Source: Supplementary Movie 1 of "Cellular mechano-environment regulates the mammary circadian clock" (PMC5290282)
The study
The authors culture primary mammary epithelial cells from PER2::Luc reporter mice in different surroundings, such as flat 2D dishes and 3D gels, and ask whether the physical environment of the cells affects their circadian clock.

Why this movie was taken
It is one of three movies of reporter cells in culture. This one shows cells seeded at high density in 3D Matrigel, a soft basement-membrane gel in which, according to the paper, such cells form acini (rounded structures with a lumen). The other two show low-density cells in 3D and in 2D. There is one greyscale panel: brightness is bioluminescence from PER2::Luc, a luciferase reporter of the clock protein PER2, with no fluorescent stain. The methods describe a luminescence microscope with a cooled EM-CCD camera, imaging cells once an hour; the printed clock runs from 0 to 71 hours over 72 frames. No drug treatment is stated for this movie, and clock synchronisation beforehand is not specified. No scale is given.

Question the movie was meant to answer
How does the PER2::Luc signal of mammary epithelial cells in a 3D gel behave over about three days, and do the separate structures behave alike?

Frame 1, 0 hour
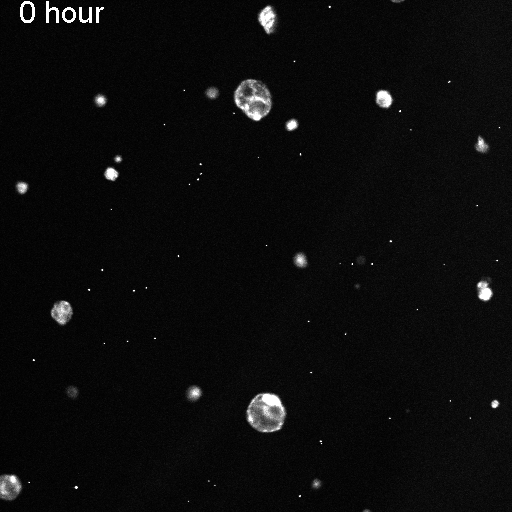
Mammary epithelial cells here live as separate multicellular clusters suspended in basement-membrane gel, and most of them are already glowing with PER2::Luc at hour 0. In each cell, CLOCK and BMAL1 drive transcription of Per and Cry genes; PER and CRY proteins accumulate, shut down their own transcription and are then degraded, a loop of about 24 hours. Because the luciferase is fused to PER2, the light follows the protein's rise and fall, provided luciferin and ATP are not limiting. In other work, laminin in such a gel signals through integrins to polarise these cells into acini.

The two largest structures look acinus-like: cells form a luminous shell around darker interiors. One is divided by glowing partitions, suggesting several lumens not yet merged, and the other carries an especially bright patch of cells on its wall. Smaller clusters glow throughout, so they are probably solid or have lumens too small to resolve; the faint, blurred ones may simply lie out of focus.

Widespread signal would fit a shared high-PER2 phase, but one frame cannot separate phase from reporter level or cell number. Three days of hourly imaging will test whether each cluster cycles, and whether clusters without direct contact peak together.

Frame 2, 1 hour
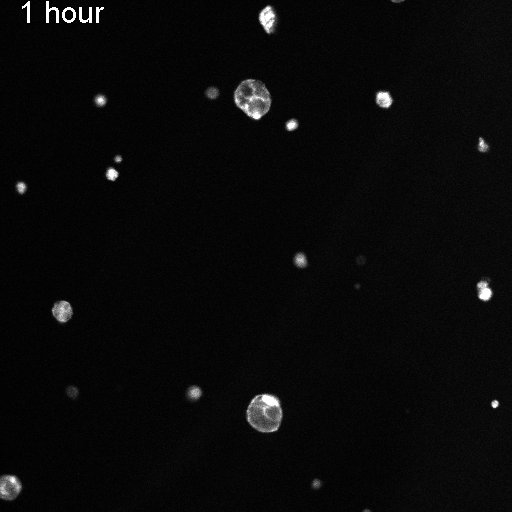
PER2::Luc output shows no clock trend yet. Between hours 0 and 1 most clusters lose some light, up to about a fifth, but the cell-free gel dims in the same step and the pinpoint lights scattered between clusters all vanish. The drop therefore probably belongs to the first exposure rather than to PER2 breakdown, and the pinpoints were probably detector events, not single cells. A clock protein builds up and decays over many hours, so one hour, about a twenty-fourth of a cycle, should change little. The brightest cells look saturated, so small changes there would be hidden.

The acinus with the bright wall patch has changed more in shape. It is slightly narrower, its shell looks thinner and crisper, and a curved strand of cells now stands out running inward from the patch, so its interior too may be subdivided. Cells may have shifted or the lumen lost a little fluid, but a small rotation or change in focal plane could look the same.

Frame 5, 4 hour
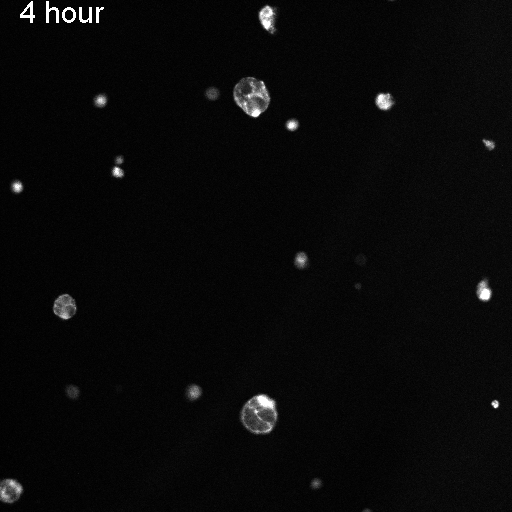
PER2::Luc has just begun to slip in much of the culture, although cell rearrangement is still the more obvious change. Both large acini and several smaller clusters hold about a tenth less light than at hour 1, the former ring-free compact clusters are nearly level, and the cluster near the left edge is still gaining. This could be the start of a shared decline in PER2, but it is small and uneven.

In the acinus with the bright wall patch, the inner strand lengthens hour by hour until it nearly spans the cavity, as expected of a cellular partition between two lumens. The steady progression favours cells moving or the whole acinus turning over a one-off focus shift. The acinus has not kept narrowing, which weakens the earlier idea of fluid loss. A mid-sized cluster that looked almost uniformly filled has enlarged slightly and now shows darker compartments between glowing walls, perhaps lumens opening with fluid, or hollows turned into focus.

Clusters also shift in different directions while others stay put, which stage drift cannot explain. In other work, mammary acini rotate in such gels by actomyosin-driven migration; gel relaxation could contribute here.

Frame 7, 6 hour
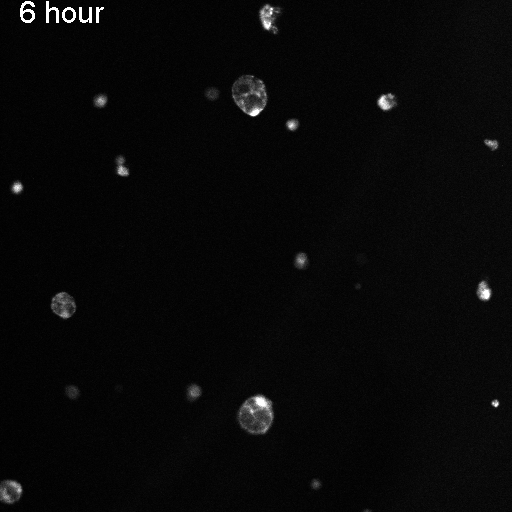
PER2::Luc is now clearly falling in nearly all clusters at once, so the slight slip of the previous hours was the start of a shared decline. The upper large acinus loses about 30% of its light over two hours, the lower one and the mid-sized compartmented cluster somewhat less, and even the left-edge cluster has turned down. The saturated wall patch of the lower acinus shrinks. Clusters without contact falling together fits PER2 degradation outpacing synthesis in cells that share a phase, perhaps set by synchronisation or handling before imaging. Luciferin depletion would also dim everything, so only a later rebound can show that this is cycling. The saturated patch on the other large acinus stays bright, but clipping could hide a fall there.

Movement continues. In the lower acinus the long inner strand gives way to a fainter, blurred network, so its earlier lengthening was probably tissue turning through the focal plane rather than a partition growing. In the small neighbouring pair, the brighter cluster slides steadily around and toward the dimmer one until they appear to touch, perhaps by cell traction on the gel. The dimmer one blurs as this happens, so the two may lie at different depths.

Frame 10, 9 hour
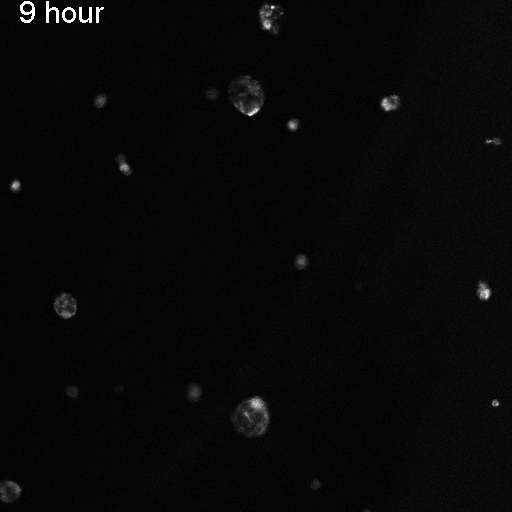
PER2::Luc keeps falling across the culture, strengthening the case for a shared declining phase. Both large acini, the mid-sized compartmented cluster and most small clusters dim progressively over three hours. The lower acinus's wall patch loses its saturation, and the patch on the other large acinus shrinks to a thin crescent, so those cells are falling too. In other work, casein kinase 1 phosphorylates a PER2 degron that recruits beta-TrCP and leads to proteasomal destruction [PMC11223080], which probably drives this decline while PER-CRY still represses new synthesis. The fall is uneven: a few compact clusters stay fairly bright, perhaps through later phase or higher reporter level. Loss of substrate remains possible until a rebound appears.

Cells keep remodelling as the light drops. The pair now overlaps, but its dimmer member has become a wide, blurred body beside a sharper bright one, so it is probably at another depth rather than joining its neighbour. A small irregular cluster near the field's edge stretches into two parts linked by a thin bridge, probably by cell migration. Another compact cluster shows a darker centre, either an opening lumen or a turn into focus.

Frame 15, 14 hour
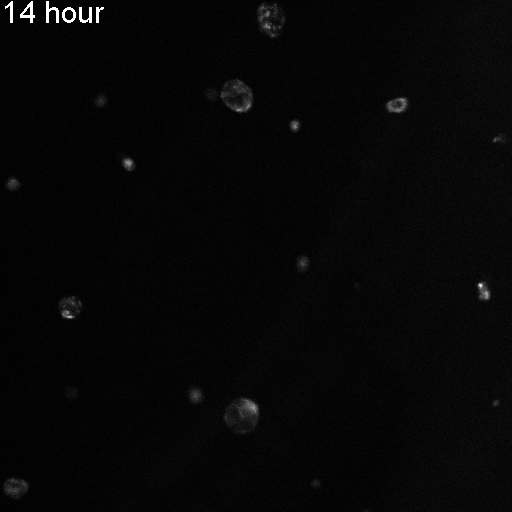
PER2::Luc passes through its trough in most clusters. The fall continues until about hours 12-13, then reverses, and by hour 14 the wall of the upper large acinus, the compact bright member of the pair and the base of the mid-sized compartmented cluster brighten. PER2 degradation has probably run down the PER-CRY pool enough for CLOCK-BMAL1 to restart transcription. A low about half a day after the bright start fits a circadian cycle, and local recovery argues against simple luciferin depletion, though cells turning into focus could also brighten patches. The timing is uneven: the cluster near the left edge and several faint ones are still sinking.

The compact cluster that had shown a darker centre resolves over these hours into a closed ring of cells around one cavity, which favours a real lumen over a passing turn. The pair's dimmer member blurs and fades almost to nothing beside the bright one, so the apparent single body does not show fusion. The upper large acinus shrinks by about a tenth in diameter, through contraction, fluid loss or rotation.

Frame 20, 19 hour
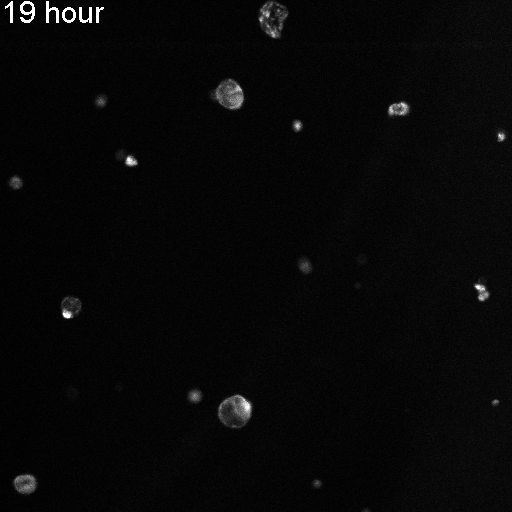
PER2::Luc is now climbing in most clusters, the rebound needed to show that the earlier fall was not simply luciferin running out. Both large acini brighten hour by hour, as do the ring-shaped cluster, several small ones and, most strongly, the base of the mid-sized compartmented cluster. Renewed CLOCK-BMAL1 transcription is probably rebuilding PER2 faster than it is degraded. Separated clusters rise together, but by different amounts: several blurred ones gain little, and compaction or refocusing may add to the brightest spots. The pair's blurred partner, almost lost at hour 14, brightens again from about hour 16, so it too follows the shared rhythm and remains a separate body.

Cells keep reshaping their clusters. The stretched two-part cluster draws into one compact body, the ring's cavity becomes pinched, and a partition sharpens across the upper large acinus. That acinus also closes the gap to its dim neighbour, while the bottom-left cluster moves inward and rounds up, perhaps through cell traction on the gel.

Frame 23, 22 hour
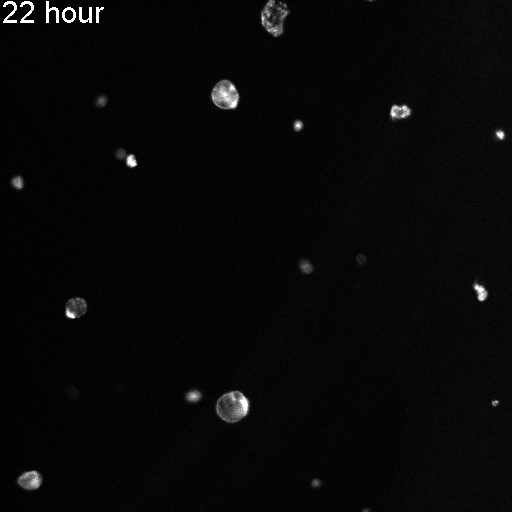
PER2::Luc is still accumulating about 22 hours in, so most clusters are well into a second rise, probably with PER2 synthesis still outpacing degradation. Nearly every cluster gains a fifth or more of its light over three hours. The upper large acinus gains almost half, especially in its centre and along one side of its wall, and the cluster near the left edge, slow to recover at hour 14, now climbs just as fast, as does the pair's dim partner. Only the faint, blurred upper-left cluster hardly changes, so its gain or phase may differ. With bright spots again near saturation, the peak cannot yet be timed.

Cells keep reorganising. In the upper acinus, the sharp partition gives way to a diffuse glowing interior, more like tissue turning through focus than a partition being removed; its dim neighbour disappears, absorbed or hidden behind it. The ring's outline becomes notched around two dark spots, suggesting its cavity is dividing. The mid-sized cluster's bulging bright base flattens into its wall as the cluster shifts, probably by cell rearrangement or rotation.

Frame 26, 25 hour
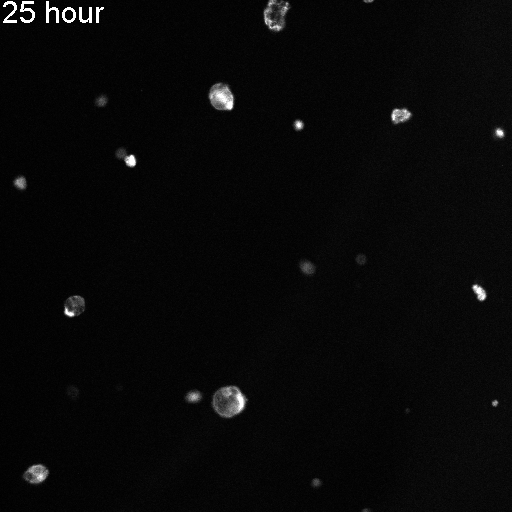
PER2::Luc accumulation has reached its crest at about hours 22-25, as expected if renewed PER-CRY repression is slowing Per2 transcription until synthesis roughly balances degradation. The upper large acinus peaks near hour 23 and has lost about a tenth of its total light by hour 25, even though its bright corner grows more saturated; the lower acinus and most small clusters hold steady. A broad crest about a day after the bright start fits a circadian period, though saturated patches hide the exact peak and only a second fall would confirm it. A very faint spot near the right side strengthens from hour 23, so it is probably a dim cell or cluster becoming detectable, not a detector event.

Movement outpaces the clock signal. The lower acinus and bottom-left cluster travel while the blurred cluster beside that acinus stays put, favouring local cell traction or gel movement over stage drift. The upper acinus tapers toward its bright corner, and the top cluster reveals a darker interior. The former ring compacts and its two dark spots become less distinct, which weakens the idea of a stably dividing cavity.

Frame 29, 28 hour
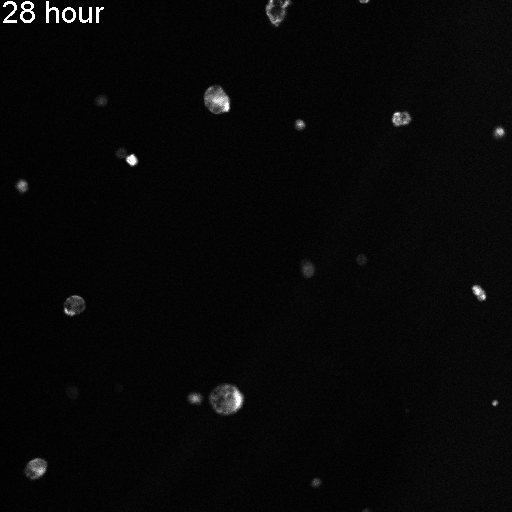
PER2::Luc has turned downward in most of the culture, the second fall needed to show a repeating cycle. Degradation is probably outpacing synthesis again as PER-CRY represses CLOCK-BMAL1. Both large acini lose about a sixth of their light over three hours, and the base of the mid-sized compartmented cluster and several isolated small clusters dim stepwise. The faint spot near the right side loses more than half its light in step with them, as expected of living reporter cells. The decline begins at about hours 24-26, roughly 22 hours after the first began, broadly circadian given hourly sampling. The pair's bright member and the lower acinus's wall patch stay near saturation, so later phase and clipping cannot be separated there.

Cells keep reorganising. The former ring now rounds into two compartments separated by a glowing wall, so the earlier doubt about a dividing cavity looks premature, though rotation could expose the same structure. The top cluster shows a more open dark interior as it moves toward the field's edge, fitting either a lumen or a new optical section, and the bottom-left cluster rounds up.

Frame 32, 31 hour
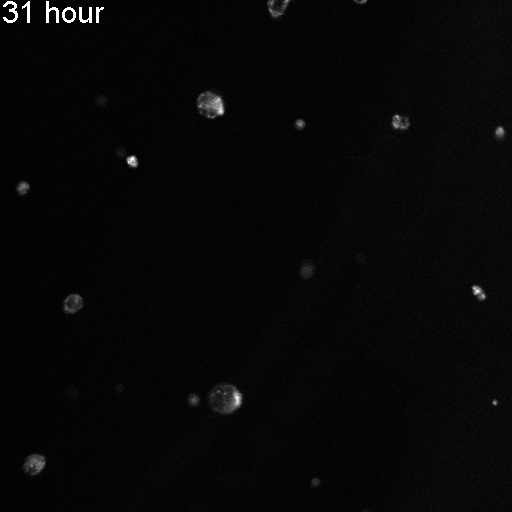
PER2::Luc is now falling across the whole culture, so the second decline is shared by clusters that do not touch. Degradation probably keeps outpacing synthesis while PER-CRY represses CLOCK-BMAL1. The pair's bright member and the lower acinus's wall patch, near saturation at hour 28, drop out of it over the next three hours. They therefore belong to the falling phase, although clipping still hides when their decline began. The wall patch also lost its saturation around hours 8-9, about 23 hours earlier, which is roughly circadian. The fall is uneven: the cluster near the left edge loses about a fifth of its light while the lower acinus and the former ring lose about 40%, and the pair's dim partner and a blurred small cluster sink toward background.

In the upper acinus, the diffuse central glow gives way to spotted walls around darker spaces, probably through rotation as well as dimming. This acinus travels one way while the top cluster leaves the field another way, again favouring local cell traction or gel movement over stage drift.

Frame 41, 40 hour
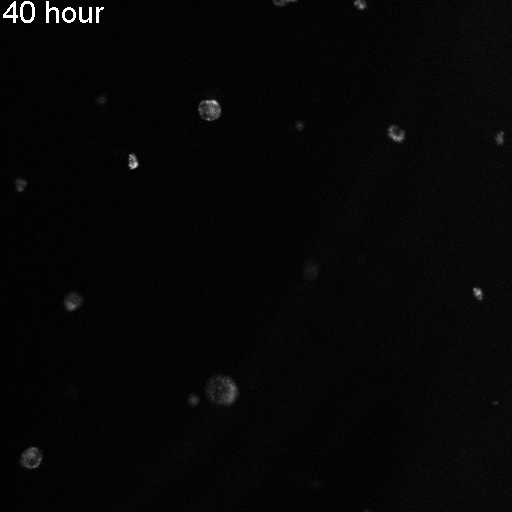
PER2::Luc passes through its second trough and begins to recover in much of the culture. The shared fall continues until about hours 36-38, then reverses. By hour 40 the lower acinus has regained about a third of its trough light and the former ring nearly half, with the upper acinus and the bottom-left cluster gaining about a fifth. This low comes roughly 24 hours after the first, supporting a circadian loop: PER-CRY has probably fallen far enough for CLOCK-BMAL1 to restart Per2 transcription. Recovery is uneven. The left-edge cluster keeps dimming until about hour 39, two hours behind the large acini as it was at the first trough, and the small isolated cluster between the upper acinus and the former ring is still fading, through later phase, weakening rhythm, cell loss or focus drift.

The upper acinus loses its bright corner and becomes smaller and rounder, by compaction, fluid loss or rotation. The former ring's dividing wall gives way to one notched cavity as the cluster moves, so its two compartments were probably a view of a turning structure, not a stable division.

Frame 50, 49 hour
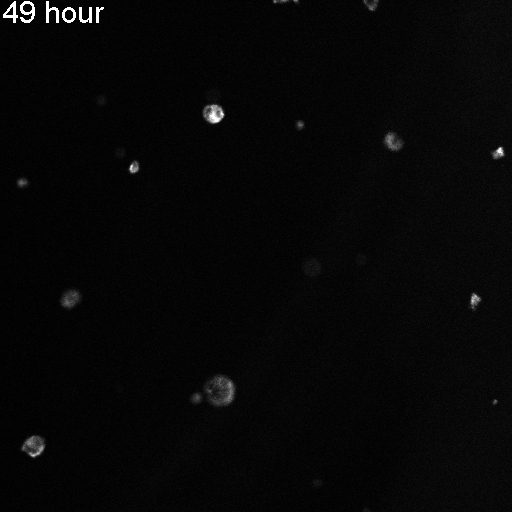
PER2::Luc is in a third high phase, cresting in most clusters at about hours 45-49. The light of both large acini roughly doubles from the trough, so the lower one keeps pace although it looks dimmer and more blurred; the upper one comes near saturation. This is roughly a day after the previous crest, as expected if CLOCK-BMAL1 has again rebuilt PER2. The right-edge and bottom-left clusters brighten too, and the former ring holds more light than at hour 40 even as it blurs. The small isolated cluster starts rising at about hour 41, so a later phase now looks likelier than cell loss. The faint spot near the right side and the pair's dim partner, both lost during the fall, become detectable again. The faint upper-left cluster gains only briefly, through damping or focus.

In the upper acinus, a bright partition now separates two dark spaces, probably lumens. A faint body reappears beside it at the place its dim neighbour held before hour 22, so the acinus had probably moved across that neighbour and hidden it, not absorbed it. The bottom-left and right-edge clusters become angular as they move, perhaps through cell traction.

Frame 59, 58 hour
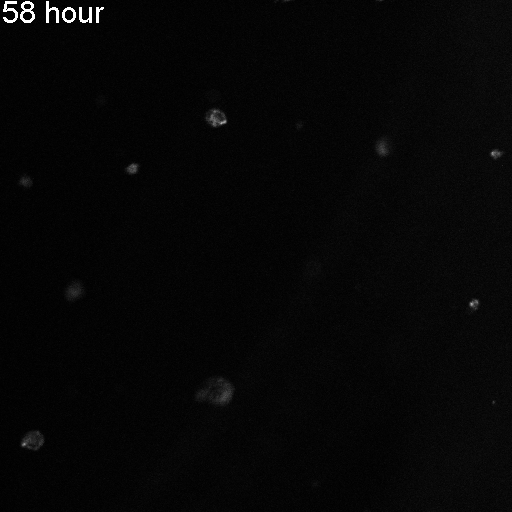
PER2::Luc is in its third shared fall, so separate clusters are still broadly in step after two days. The upper acinus declines from about hours 49-50 and leaves saturation stepwise, and the lower acinus, bottom-left and right-edge clusters fall with it. This onset comes about a day after the second, consistent with PER-CRY repression again letting degradation outpace synthesis. Slow loss of substrate or cell health could deepen the fall. The small isolated cluster fades almost to background along with the others, so a stable phase delay now looks less likely than low amplitude or changing focus. The pair's dim partner, visible again during the crest, also sinks from view.

As the upper acinus dims, its bright partition gives way to a spotted shell around darker space, with a bright patch left at one corner, probably through rotation as well as dimming. The lower acinus's small neighbour closes the gap and becomes a blurred lobe on its side by hours 55-58, through cell traction or possible joining, though overlap in depth could mimic contact. One right-edge cluster loses its angular outline and rounds up.

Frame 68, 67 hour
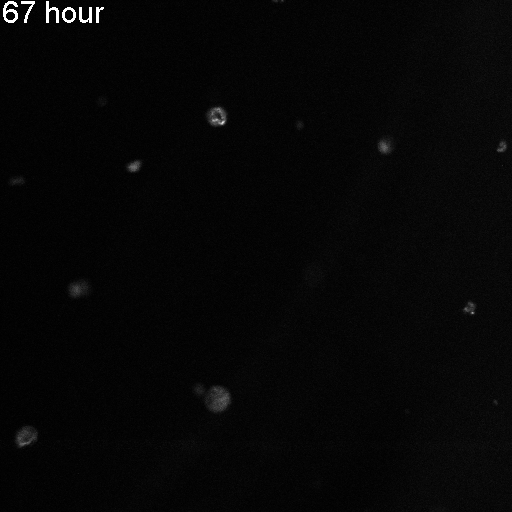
PER2::Luc passes its third trough and starts to rise again, so the loop is still running in separate clusters late on day three. The dimmest phase falls at about hours 59-62. By hours 64-67 the upper acinus, the former ring and the lower acinus brighten, and the small isolated cluster returns faintly. Lows near hours 12-13, 36-38 and 59-62 fit a period of about 24 hours, with CLOCK-BMAL1 probably restarting Per2 transcription as PER-CRY repression eases. Recovery despite the weaker signal argues against substrate loss or cell death as the main cause of the last fall. The left-edge cluster instead dims and flattens as it moves outward, so phase, focus or cell loss remain possible there.

The lower acinus rounds up while its side lobe narrows and draws away as a small, separate body, so the earlier contact was not lasting fusion. The upper acinus now shows a nearly closed shell around one central dark space, probably a lumen, although rotation could reveal the same view.

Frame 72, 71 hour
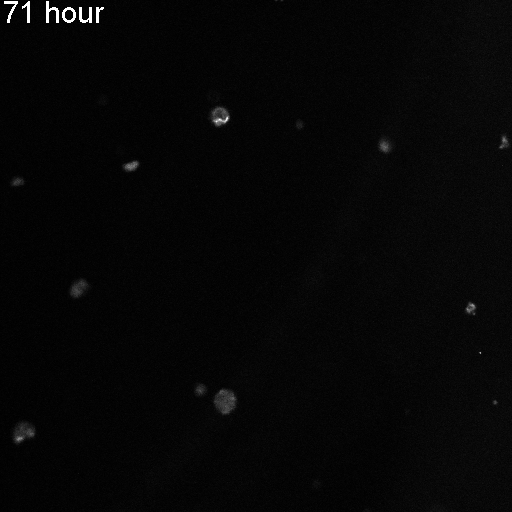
PER2::Luc is levelling off as the movie ends, probably at a weak fourth crest. Both large acini and the bottom-left and mid-sized clusters stop gaining at about hours 66-69, roughly 22 hours after the third crest, and the former ring has already slipped back. The right-edge clusters, the pair and the small neighbour of the lower acinus still brighten. The left-edge cluster now brightens and compacts, so its earlier dimming was more likely delayed phase or focus than cell loss. The faint spot near the right side is visible again. With so little light and no following fall, the exact crest stays uncertain.

Over three days, separate clusters therefore show repeated, broadly synchronous PER2 cycles of about 24 hours, with shrinking amplitude and some looseness in timing. Shared starting phase could explain this without communication between clusters.

Cells still remodel their structures. The lower acinus moves away from its stationary neighbour, widening the gap. The bottom-left cluster changes from a rounded shell to a notched body. The upper acinus brightens along one side of its wall, with a curved band of cells just inside; either change could reflect cell rearrangement or rotation.

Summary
Mammary epithelial cells in these gel-embedded clusters run a feedback clock. CLOCK-BMAL1 drives Per and Cry transcription, PER-CRY represses it, and PER2 breakdown lifts the repression. PER2::Luc light reports the PER2 level, if substrate and ATP suffice. Most clusters began bright, started to fall at about hours 2-4 and reached a trough near hours 12-13. They climbed to a crest at about hours 22-25, fell again from hours 24-26 and bottomed near hours 36-38. A third crest came near hours 45-49, a third trough near hours 59-62, and a weak fourth rise levelled off at about hours 66-69. The repeated rebounds argue against substrate loss as the cause of each fall, but each crest of the two large acini held only about half to 70% of the light of the one before, through damping, phase spread, substrate loss, cell loss or focus. Meanwhile cells kept reshaping and moving their clusters, so the lumens and partitions seen early changed, partly because structures probably rotated through the focal plane. Two apparent mergers, of a small pair and of the upper acinus with its dim neighbour, were bodies blurring, fading or hiding one another.

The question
PER2::Luc rises and falls with a period of about 24 hours over three days, and most separate clusters do so broadly together, including very faint ones that come into view only near each crest. Clusters are not identical: the left-edge cluster ran about two hours late and later drifted further, the small isolated cluster recovered weakly, and several blurred ones faded. The movie answers clearly that rhythms exist and are broadly shared, but only partly how alike they are, because saturation, focus and movement obscure amplitude and exact phase. Shared timing may simply reflect a common starting phase. The movie alone cannot show whether 3D surroundings or cell density strengthen the clock; that needs the companion movies and quantified traces. In related work, mammary epithelial cells cycle with larger amplitude in 3D gels than on stiff 2D dishes [PMC5897718].

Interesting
1. Both large acini shrink: the upper ends at a little over half its starting width, mostly between hours 9 and 45, and the lower at about two thirds. Cells may be contracting, losing lumen fluid or dying. I am fairly confident of smaller outlines, less so of lost volume, since focus may shift. Confocal stacks with membrane and cleaved-caspase-3 markers, with and without myosin inhibition, would test this.

2. Parts of one acinus wall outshine the rest, as in the lower acinus at hours 0-9 and the upper at hour 25. Cells may differ in PER2 level, phase or lineage, or simply overlap in depth. The patches are clear, their cause is not. Single-cell tracking with a constitutive nuclear marker and luminal and basal lineage markers would help.

3. Clusters travel in different directions while close neighbours stay put, as around the lower acinus. Cell traction or local gel flow could do this; I am confident of the movement, not its source. Beads in the gel and actomyosin inhibitors would distinguish them.

